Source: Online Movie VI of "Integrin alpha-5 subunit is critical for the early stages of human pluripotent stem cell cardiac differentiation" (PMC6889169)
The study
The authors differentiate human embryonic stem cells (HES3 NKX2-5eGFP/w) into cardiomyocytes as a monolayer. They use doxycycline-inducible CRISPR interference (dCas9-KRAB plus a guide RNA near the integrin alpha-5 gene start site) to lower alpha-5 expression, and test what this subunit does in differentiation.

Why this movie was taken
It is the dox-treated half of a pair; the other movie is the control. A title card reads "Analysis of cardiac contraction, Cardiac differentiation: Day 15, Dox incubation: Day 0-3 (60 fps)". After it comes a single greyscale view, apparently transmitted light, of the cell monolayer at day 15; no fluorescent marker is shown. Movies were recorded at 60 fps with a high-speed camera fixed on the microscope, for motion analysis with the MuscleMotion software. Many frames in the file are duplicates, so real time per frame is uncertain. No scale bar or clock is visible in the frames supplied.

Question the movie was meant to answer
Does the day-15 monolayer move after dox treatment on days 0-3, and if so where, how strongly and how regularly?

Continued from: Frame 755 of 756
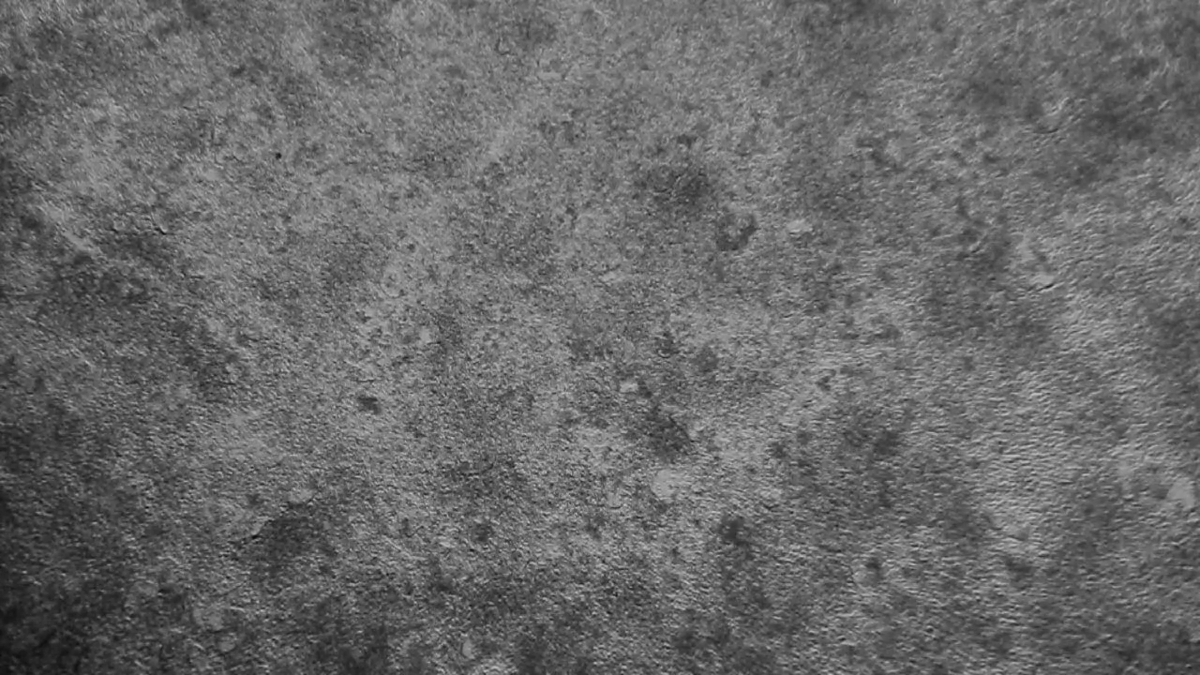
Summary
In a working cardiac monolayer, action potentials raise calcium inside cardiomyocytes, sarcomeres shorten, gap junctions spread the excitation, and cadherins and integrins pass the force to neighbours and matrix. Here human embryonic stem cells received dox on days 0-3, to repress integrin alpha-5, a fibronectin receptor subunit, around the expected time of mesoderm formation.

At day 15 the cells form a dense, continuous sheet, first seen at frame 121 after the title card. From then to frame 755 the sheet beats weakly but regularly, about fourteen cycles of 44 frames each, near 80 per minute if playback is real-time. Cells are pulled and released by only about 0.04% of the width of the view at a typical place and about 0.1% where movement is largest, so the beat is easily missed by eye. Different areas shorten at different moments, so the sheet as a whole never pauses. The tissue stays attached and returns almost to the same shape after each beat. Functional cardiomyocytes therefore formed and are probably coupled. The cause of the weak movement is not visible.

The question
Yes, the day-15 monolayer moves after dox treatment. The movement reaches most of the view, is greatest on the side with the ridged texture and weakest or undetectable in the darkest corner. It is small: the control movie of the pair moves about ten times as far across its view. It is regular: cycle length stays within 42 to 46 frames and size hardly changes, while the control cycles every 40 frames or so. The rate in real time depends on the 60 fps label; duplicated frames could make it faster. The comparison of strength is less certain, because there is one field per condition and neither has a scale bar. It suggests weaker contraction after early alpha-5 repression but does not prove the cause, since the knockdown level, cardiomyocyte number and force are not shown.

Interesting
First, a beating tissue forms despite early alpha-5 repression. In the companion day-15 dox movies, the fluorescence, presumably the NKX2-5 reporter, lights up large areas at low magnification but only clusters and strands in the closer field, whereas in the controls it is more continuous between round gaps. Other fibronectin receptors may have compensated: in another cardiac protocol, antibodies against alpha-4 or beta-1 blocked differentiation at day 0, alpha-V blocking was borderline, and alpha-5 blocking had no significant effect (PMC9236614). That beating persists is certain; compensation is a guess. Alpha-5 staining during and after dox, with alpha-4 or alpha-V blocking in the knockdown, would test it.

Second, areas share one period but shorten at different times, spread smoothly across almost a whole cycle, and the control does the same. The spread of timing is therefore probably not due to the knockdown. Slow or circulating excitation could cause it; spiral re-entry has been recorded in human stem-cell-derived cardiac sheets (PMC5715012). Passive stretching of some areas by others could also contribute, and contraction order need not follow excitation order (PMC7511828). The timing pattern is well supported, its cause is not. Voltage or calcium mapping, and stopping myosin while recording calcium, would separate them.

Third, the weak movement could reflect fewer cardiomyocytes, less force per cell, or stiff non-contractile tissue between them. The thicker patches and the ridged side move at least as much as the rest, so local stiffening there is unlikely. Confidence in the cause is low. Troponin T counts, sarcomere imaging in single cells and traction force measurements on several fields per condition would decide it.

